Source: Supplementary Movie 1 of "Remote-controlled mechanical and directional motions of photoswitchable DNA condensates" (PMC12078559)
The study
The authors make micrometre-scale, membrane-free condensates from synthetic Y-shaped DNA nanostructures that join through short single-stranded sticky ends. Azobenzene, a compound that changes shape under ultraviolet (UV) or visible light, is inserted in the sticky ends, and the authors test what light does to the material. There are no cells.

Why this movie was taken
It belongs to the basic characterisation of the condensates at constant temperature. Azobenzene-modified condensates, prepared in a gel state, are held at 56°C in buffer on a heating stage, irradiated with weak UV (0.34 mW per square cm) and imaged by time-lapse confocal microscopy. Green is DNA; for confocal imaging the methods state the nucleic acid dye SYBR Gold. Black is regions with little or no signal. Single panel. The printed clock, read as h:min:s, runs from 00:00:00 to 01:03:20, about 10 s per frame if evenly spaced. Scale bar 200 µm. The exact azobenzene position and the moment UV was switched on are not stated for this movie.

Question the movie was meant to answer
Does UV irradiation at constant temperature change the shape, texture or physical state of the DNA condensates, and if so how and when?

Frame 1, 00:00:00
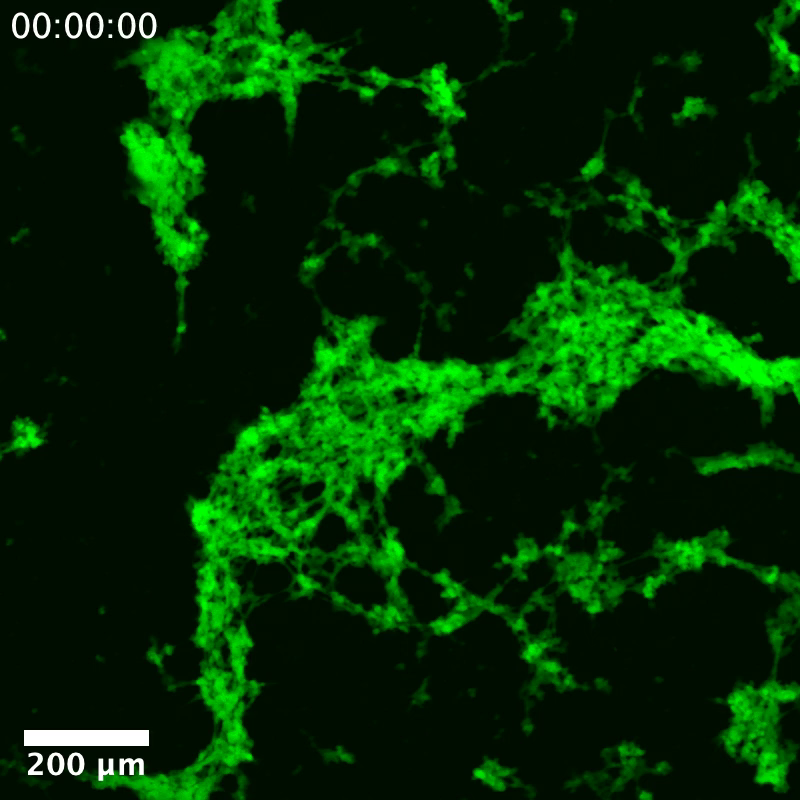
Y-shaped DNA nanostructures form this material by pairing the single-stranded sticky ends on their three arms, so each motif can bridge several neighbours and many weak, reversible bonds add up to a DNA-rich phase. How long those bonds last sets its physical state: at long lifetimes the motifs are locked into a gel, while at short ones they swap partners and the phase flows like a liquid. In other Y-motif DNA, warming takes the material from gel through liquid to dispersed motifs [PMC10044877]. Azobenzene makes the bonds light-sensitive. In other DNA systems its flat trans form stacks within the duplex, whereas UV converts it to the bent cis form, which weakens pairing. The experiment asks whether that switch alone, at a constant 56°C, can change the material's state.

At time zero the DNA has the look of the arrested gel it was prepared as. SYBR Gold marks a porous network of small clumps joined into thick bands and thin bridges, with ragged edges and open holes tens of micrometres or more across. A liquid would tend to round up thin threads and close holes to reduce its surface, so their survival suggests the sticky-end bonds still resist surface tension, though one frame cannot show whether anything is moving. The surroundings look dark, but that does not tell how much DNA is free in solution, because dispersed motifs would give only a faint, even glow. Clumps probably stuck on contact without fusing.

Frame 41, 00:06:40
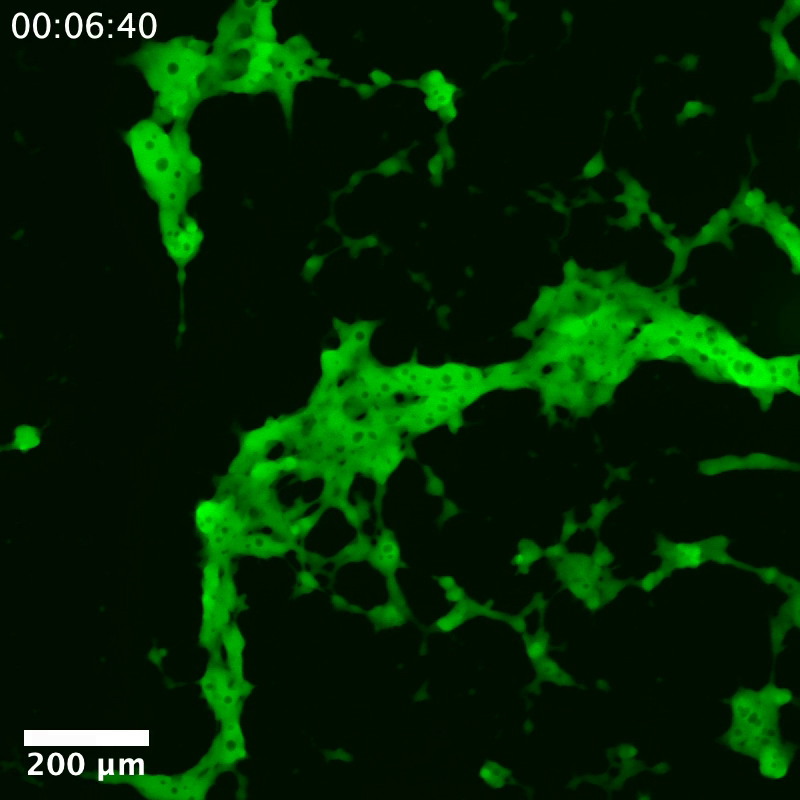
The DNA gel has begun to flow: its sticky-end bonds now probably break and re-form fast enough for motifs to exchange partners, so surface tension can reshape the material. Texture changes from the first 20 seconds, with no quiet lag. The clumps are still distinct at 1 minute, blur together by about 2 to 3 minutes, and have fused into smooth-edged bands by 6:40; this rounding is strong evidence of a liquid. Thin strands bead up or break, such as those linking the central band to the networks above and below it.

Some gaps between clumps close or persist as trapped buffer, but the liquid also opens pockets of its own. From about 3:20 to 4:40, faint round DNA-poor spots appear inside the brightest, continuous DNA of the right-hand band and the upper-left arm, where no gap was visible, and the largest in that arm is about 17 µm wide by 6:40.

The large bands keep their layout because a viscous liquid takes longer to relax over longer distances. The SYBR Gold signal in this plane has already fallen by about a fifth, so bleaching, flow out of the plane or some loss of motifs to solution must be allowed for; dark surroundings do not exclude the last. Weakening by cis-azobenzene fits the softening, but with UV onset unstated and no unirradiated control here, slow relaxation at 56°C alone remains possible.

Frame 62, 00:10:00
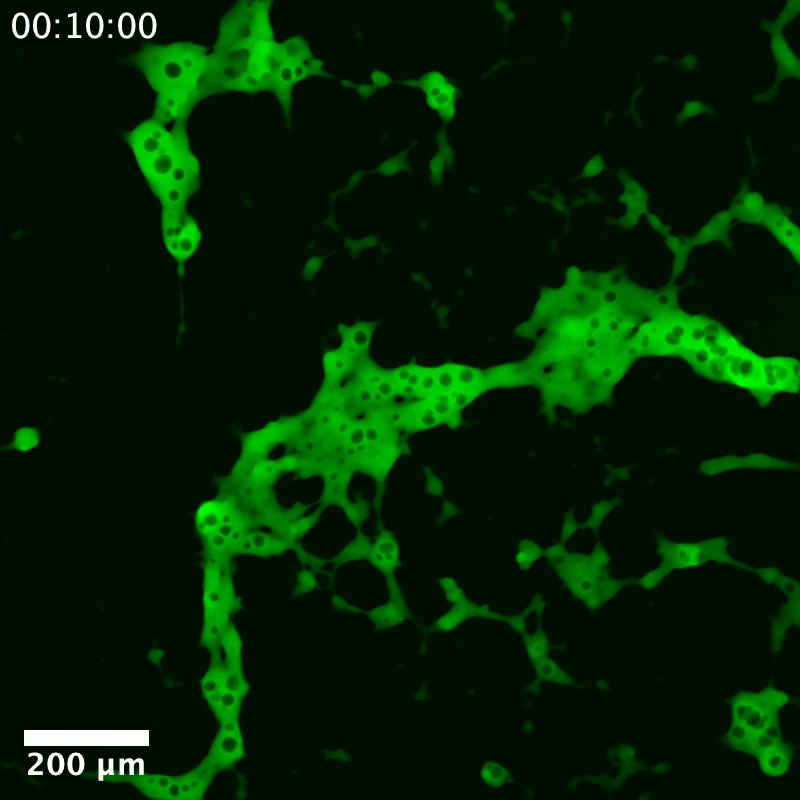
The DNA liquid is now opening up from within: the round, DNA-poor pockets that first showed a few minutes ago enlarge, and more become visible. In the upper-left arm, the largest pocket widens steadily from about 17 to 27 µm, and its neighbours roughly double. Faint pockets already present in the right-hand band and in a small isolated droplet also grow and darken, as do those in the lower-right clump.

Simple trapping would not explain this steady growth, so buffer or dilute solution must be collecting inside. The pocket radius rises by roughly 20 to 35 nm per second, close to the 2 to 32 nm per second measured for pockets in DNA-nanostar droplets cut by an enzyme, where freed DNA fragments draw water in by osmosis [PMC10275875]. Motifs set free by weakened sticky ends and trapped in the pockets could probably do the same here; alternatively, loosened motifs may pack more densely and expel buffer.

The outer edges draw in slightly instead of swelling, and the signal in the imaged plane falls by another tenth, so DNA is also being bleached, moved out of the plane or lost. The near-circular pockets and smoother lobes support a liquid whose bonds rearrange within minutes. Pointed corners and thin tails persist, possibly because the edges stick to the glass.

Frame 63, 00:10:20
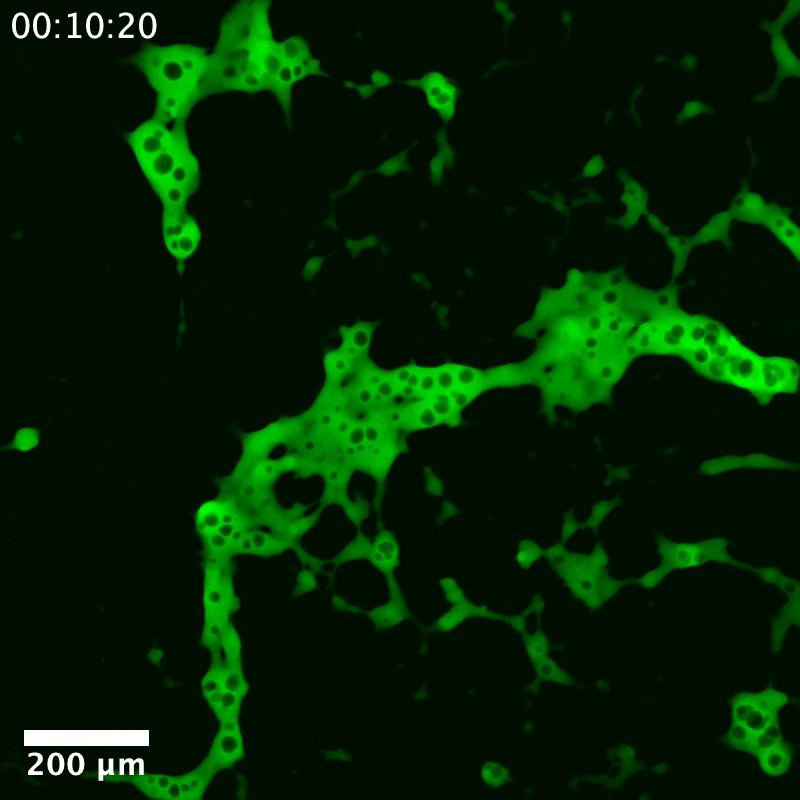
The DNA liquid shows larger, darker pockets everywhere at once, but this jump probably does not record the true pace of pocket growth. In the upper-left arm, pockets that had been widening by only about 1 µm between images gain about 3 to 6 µm in this single 20-second step, and a few tiny ones become visible in the broad lobe of the right-hand network. The whole field shifts together: background, sharpness and the brightness of several pieces step up although the signal had been fading steadily. A refocus or an unrecorded pause in imaging explains that better than a sudden burst of filling, so this pair of images should not be used to time pocket formation.

The direction agrees with the earlier steady trend. Pockets are largest in the bright, probably thicker bands, and absent from the narrow bridge joining the central and right-hand networks and from the isolated rod. Fluid or freed motifs may escape quickly from thin DNA but collect where the path out is long, although thin strands also leave pockets little room. Touching or overlapping pockets remain distinguishable, perhaps at different depths or separated by viscous DNA films.

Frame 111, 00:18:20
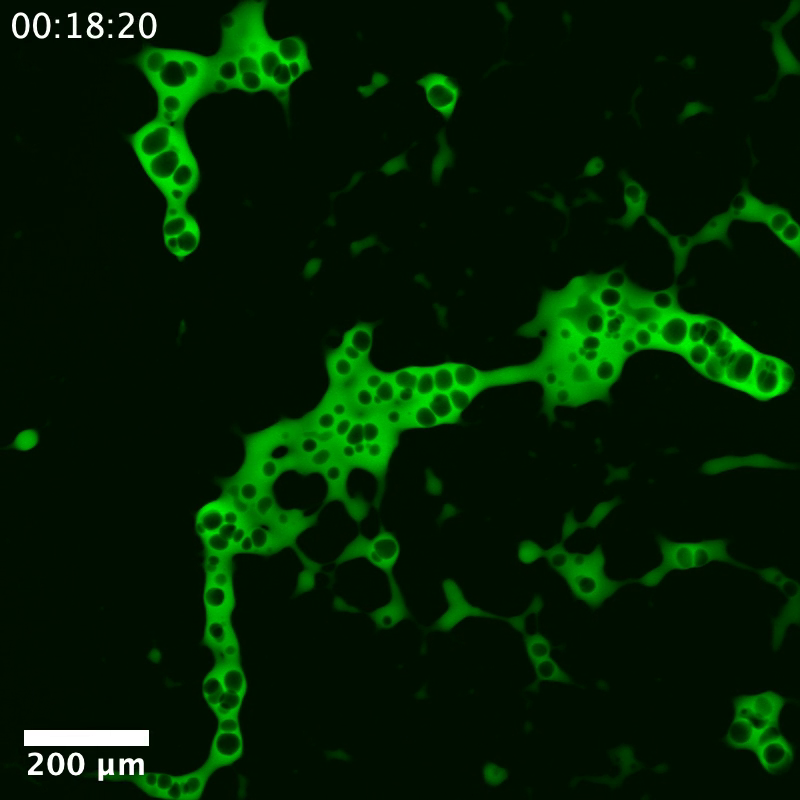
The DNA liquid is coarsening into something like a wet foam, as its buffer-rich pockets keep growing and merging over eight minutes. In the upper-left arm the larger pockets widen from about 30 µm to 40-50 µm, and clusters in the small droplet beside it and in the loop below the central mass each become a single large pocket. Merging needs the DNA film between pockets to drain and rupture, so the bonds must still be exchanging. Elsewhere, crowded neighbours flatten against films that have not yet broken.

Merging alone cannot explain the growth, because isolated pockets also enlarge and new ones open, some in thinner arms. The outline draws in rather than expanding, and the signal in this plane falls by nearly a fifth, so DNA is probably compacting, moving out of the plane or being lost. Bleaching contributes, but the isolated rod fades faster than the brightest DNA, which uniform bleaching would not produce. A small droplet near the bottom loses its visible pocket, perhaps by drainage, though a focus shift could hide it.

Surface tension also breaks the strand leading to the upper droplet and rounds the right-hand band's tip. Edge adhesion, if present, is therefore only partly holding. The bridge and rod remain pocket-free, and the bridge thins from about 35 to 25 µm.

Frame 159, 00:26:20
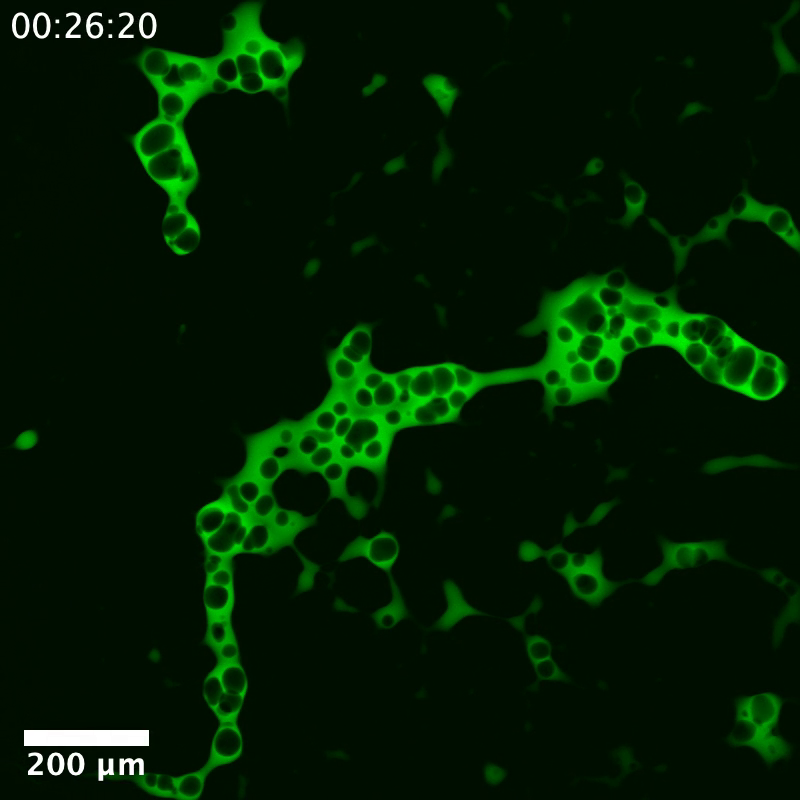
The DNA liquid now loses pockets as well as enlarging them: some near the outer edge deflate over several minutes, probably because buffer leaks out through the thin DNA between them and the outside. The pocket in the isolated upper droplet begins to narrow and fill at about 19:40, is more than half filled by 22:20 and is nearly gone by 26:20, leaving a smaller, DNA-filled droplet. The pocket in one lobe of the lower-right clump fills between about 20:00 and 25:00, and one at the right corner of the upper-left network sags from about 22:00. In the right-hand band, a large pocket gives way to a smaller one. These gradual losses, with DNA moving into the space, suggest a slow leak or a narrow breach more than a burst; a general focus shift is unlikely because nearby pockets keep growing.

Filling and merging continue deeper inside. Pockets crowd the broad right-hand lobe, where a vague dim region becomes a large pocket, and neighbours merge near the band's tip and above the long left-hand strand. Strands of the loop below the central mass break, so surface tension is still reshaping a liquid. Small isolated pieces keep fading and shrinking faster than the large networks, which leaves room for slow loss of motifs to solution.

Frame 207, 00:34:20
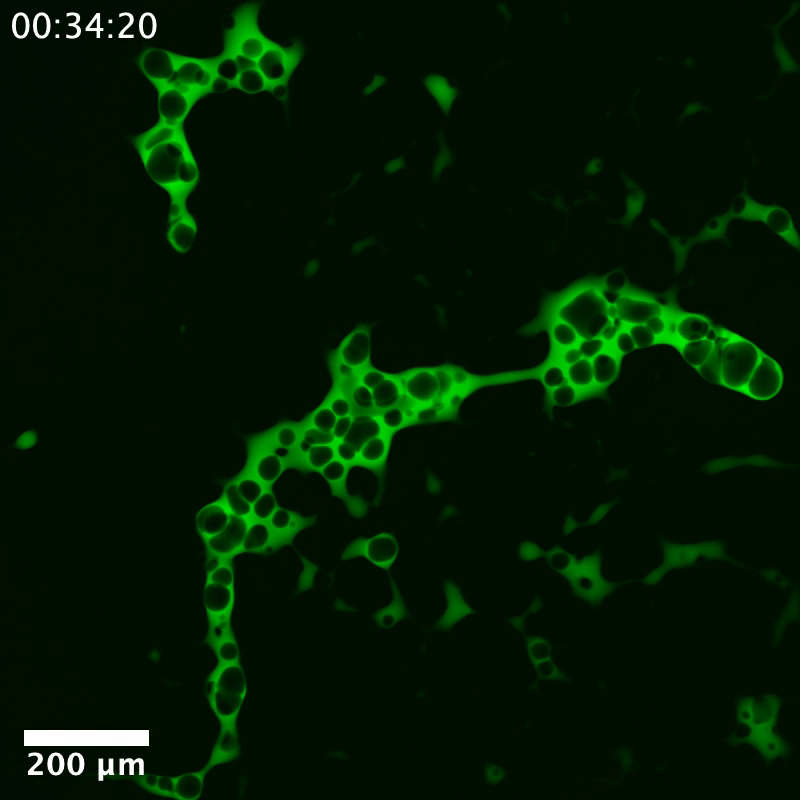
The DNA liquid now mainly redistributes and sheds its internal buffer: few new pockets open, while existing ones merge or empty. In the broad bands, films rupture between neighbours. The right-hand band's tip consolidates into a few large, flattened compartments, two pockets at the central network's upper tip become one, and a cluster on the long left-hand strand becomes a single large pocket.

Thin, isolated structures lose pockets instead, probably because less DNA separates them from outside buffer. A strand pocket near the bottom stays round until about 28:20, then narrows and dims gradually and is still a faint, pinched space at 34:20. A pocket in a lower-right piece narrows from about 40 to 20 µm over several minutes. Both point to slow leakage through the DNA phase or a narrow breach. The upper-left network's end lobe shrinks as it goes from two pockets to one, which a focus shift would not readily explain.

If pocket filling is fading, the network may be nearing the end of its buffer-releasing rearrangement. The bridge survives but thins from about 19 to 15 µm, so relaxation is slow and incomplete.

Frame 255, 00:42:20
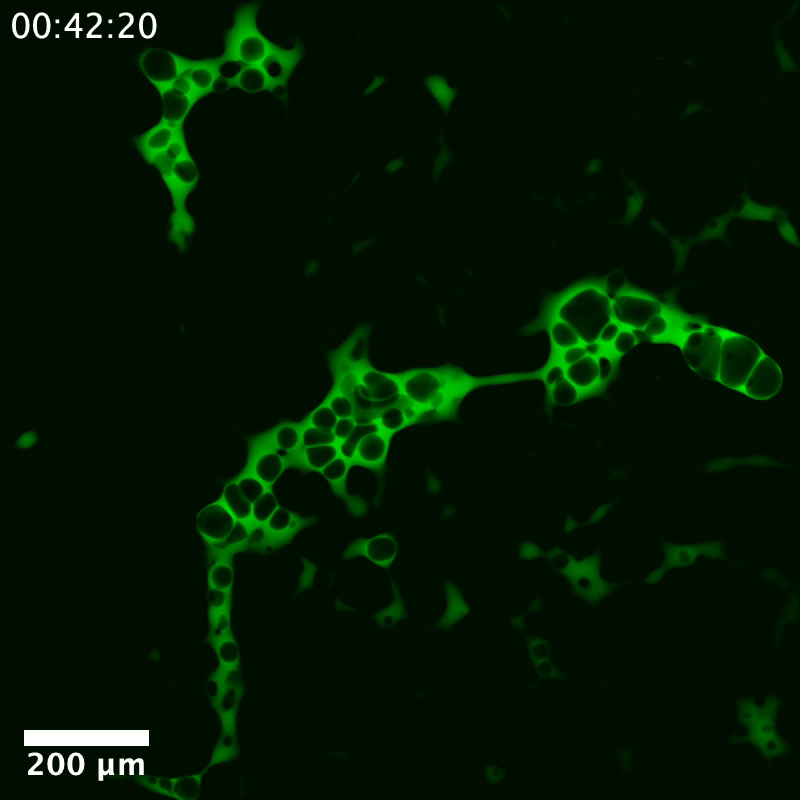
The DNA liquid is now emptying its internal foam faster than it fills, and the losses reach the thicker arms, not only the thin, isolated structures. The largest pocket in the upper-left arm, about 60 µm wide, is gone by about 39:40, leaving small pockets in DNA that has flowed into the space. That network's end lobe, the central network's upper tip and the merged pocket on the long left-hand strand all deflate too. Several shrink over minutes, which suggests slow leakage or a narrow breach rather than sudden rupture. The arm's edge draws inward as its pocket empties, which favours real drainage over a focus shift.

The end lobe and tip collapse into irregular shapes instead of rounding, so the DNA is probably still viscous or stuck to the glass.

Merging continues deeper inside, while the right-hand tip keeps three compartments behind intact films. A small pocket appearing in a lower-right band shows filling has not stopped everywhere.

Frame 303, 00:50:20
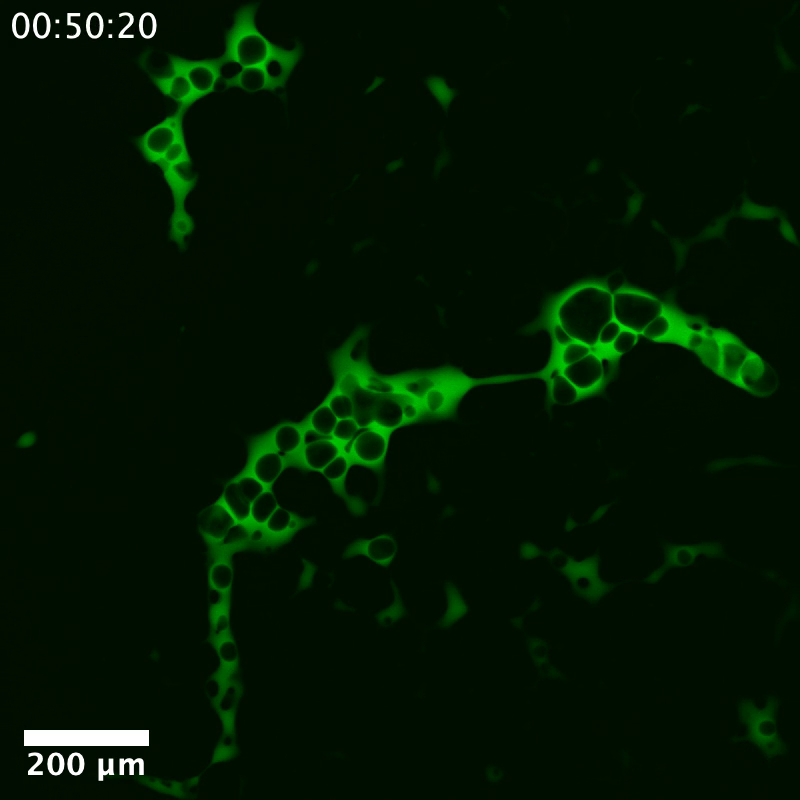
The DNA liquid keeps draining its internal foam, and the losses now reach the large compartments of the right-hand band's tip. The shell around them starts to draw in at about 45:00, and the three compartments then fill in sequence: the inner one from about 46:40, the middle one after 47:20 and the end one after about 49:00. The tip narrows from about 80 to 60 µm while the films between them stay recognisable. Buffer is therefore probably leaking through the outer DNA shell, with no need for those inner films to rupture. DNA-rich material now lies across the compartments, perhaps because the shell is sagging into the imaged plane.

The upper-left network's corner pocket and the one below it collapse too, leaving a thin neck between its arms. Pockets in the upper central network and at its lower-left corner become dim and irregular.

Deep in the right-hand lobe, the largest pockets persist or grow slightly as some small neighbours shrink, so coarsening continues. Several small pockets in the far lower-right clump give way to one. The isolated droplet below the central mass keeps its pocket, so thinness alone does not predict drainage. The bridge survives at about 10 µm. Peripheral pieces go on fading faster than the large networks, so partial loss of DNA to solution cannot be ruled out.

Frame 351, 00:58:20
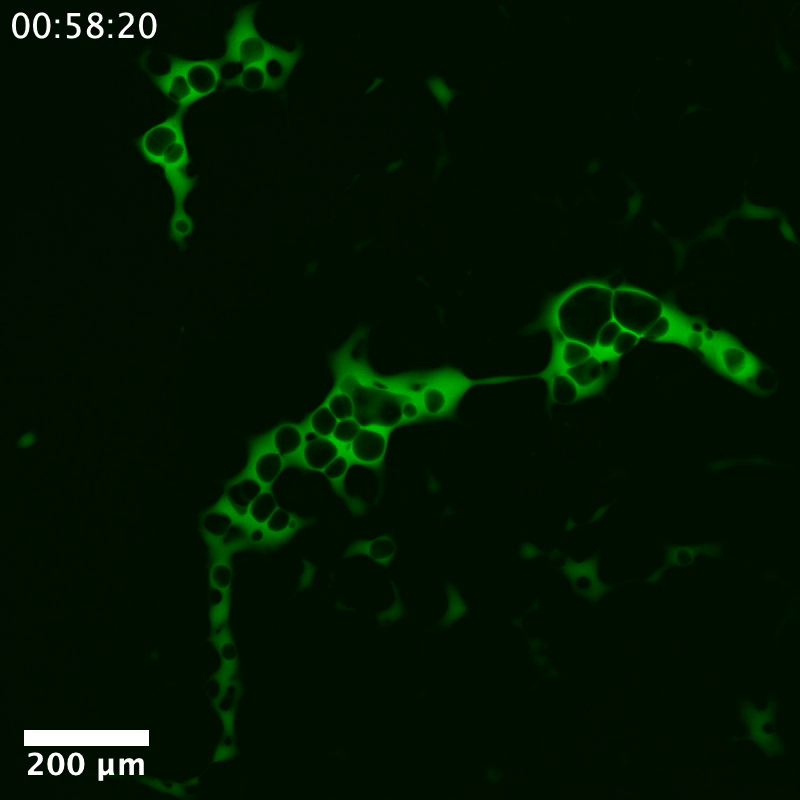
The DNA liquid is still draining and coarsening, and a large pocket deep in the right-hand lobe now begins to fail. That pocket, nearly 60 µm wide, stays clear until about 54:00, then fills progressively and by 58:20 is dim and irregular, with DNA across it and one small dark space left. A change spread over about four minutes suggests a slow leak or a narrow breach. The largest pockets beside it hold, so failure is local.

In the right-hand band's tip, the three deflating compartments give way to mostly solid DNA around one pocket and a faint remnant at the end. The films between them did not last, so DNA is flowing into the emptied space.

Two pockets in the upper central network join into one broad compartment, whose inner part then dims as DNA appears in it. A pocket in the upper-left network widens from about 40 to 50 µm. Without a visible merger, that may reflect fluid passing between pockets or continued collection of buffer from the DNA. The large networks keep their layout while their edges draw in a little, and the bridge survives at under 10 µm: relaxation is slow and incomplete. The in-plane signal falls by about another fifth, so bleaching or gradual DNA loss continues alongside it.

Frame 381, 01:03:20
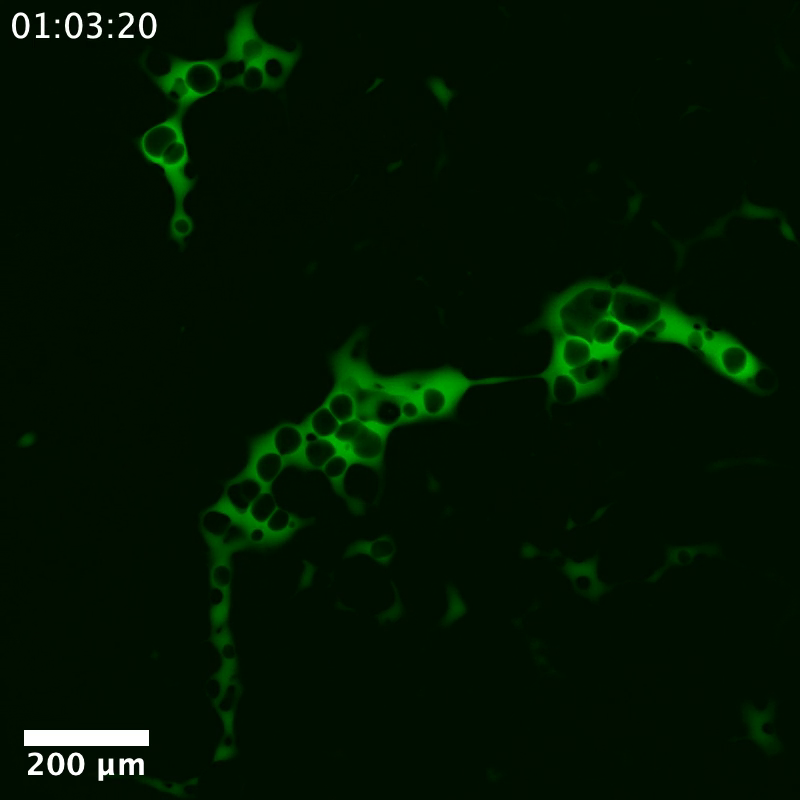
The DNA liquid now drains even its largest buffer compartments, so deep position only delayed their failure. In the right-hand lobe, the biggest pocket, about 90 µm wide, begins to dim at about 59:20 and its neighbour follows from about 01:00:40. DNA spreads across both while the film between them stays recognisable, suggesting separate leaks through the outer shell. As they slacken, smaller pockets beneath them change from flattened to rounder, as expected if fluid pressure had been squeezing them.

In the central network, a 50 µm pocket dims between about 01:00:40 and 01:01:40, and the broad compartment above it becomes mostly DNA around one smaller round pocket. The tip pocket clears and rounds, so local refilling or a focus shift is possible.

The bridge survives as a thread of about 6 to 10 µm. Over the hour, the gel has become a slow, viscous liquid that fused, foamed and partly drained. The SYBR Gold signal in this plane has fallen by about four-fifths, and small isolated pieces have lost over nine-tenths of theirs against about three-quarters for the large networks. Bleaching, deflation and focus contribute, but slow dissolution of DNA is likely enough that dark surroundings should not be read as no loss. Attributing the changes to UV still needs an unirradiated 56°C control.

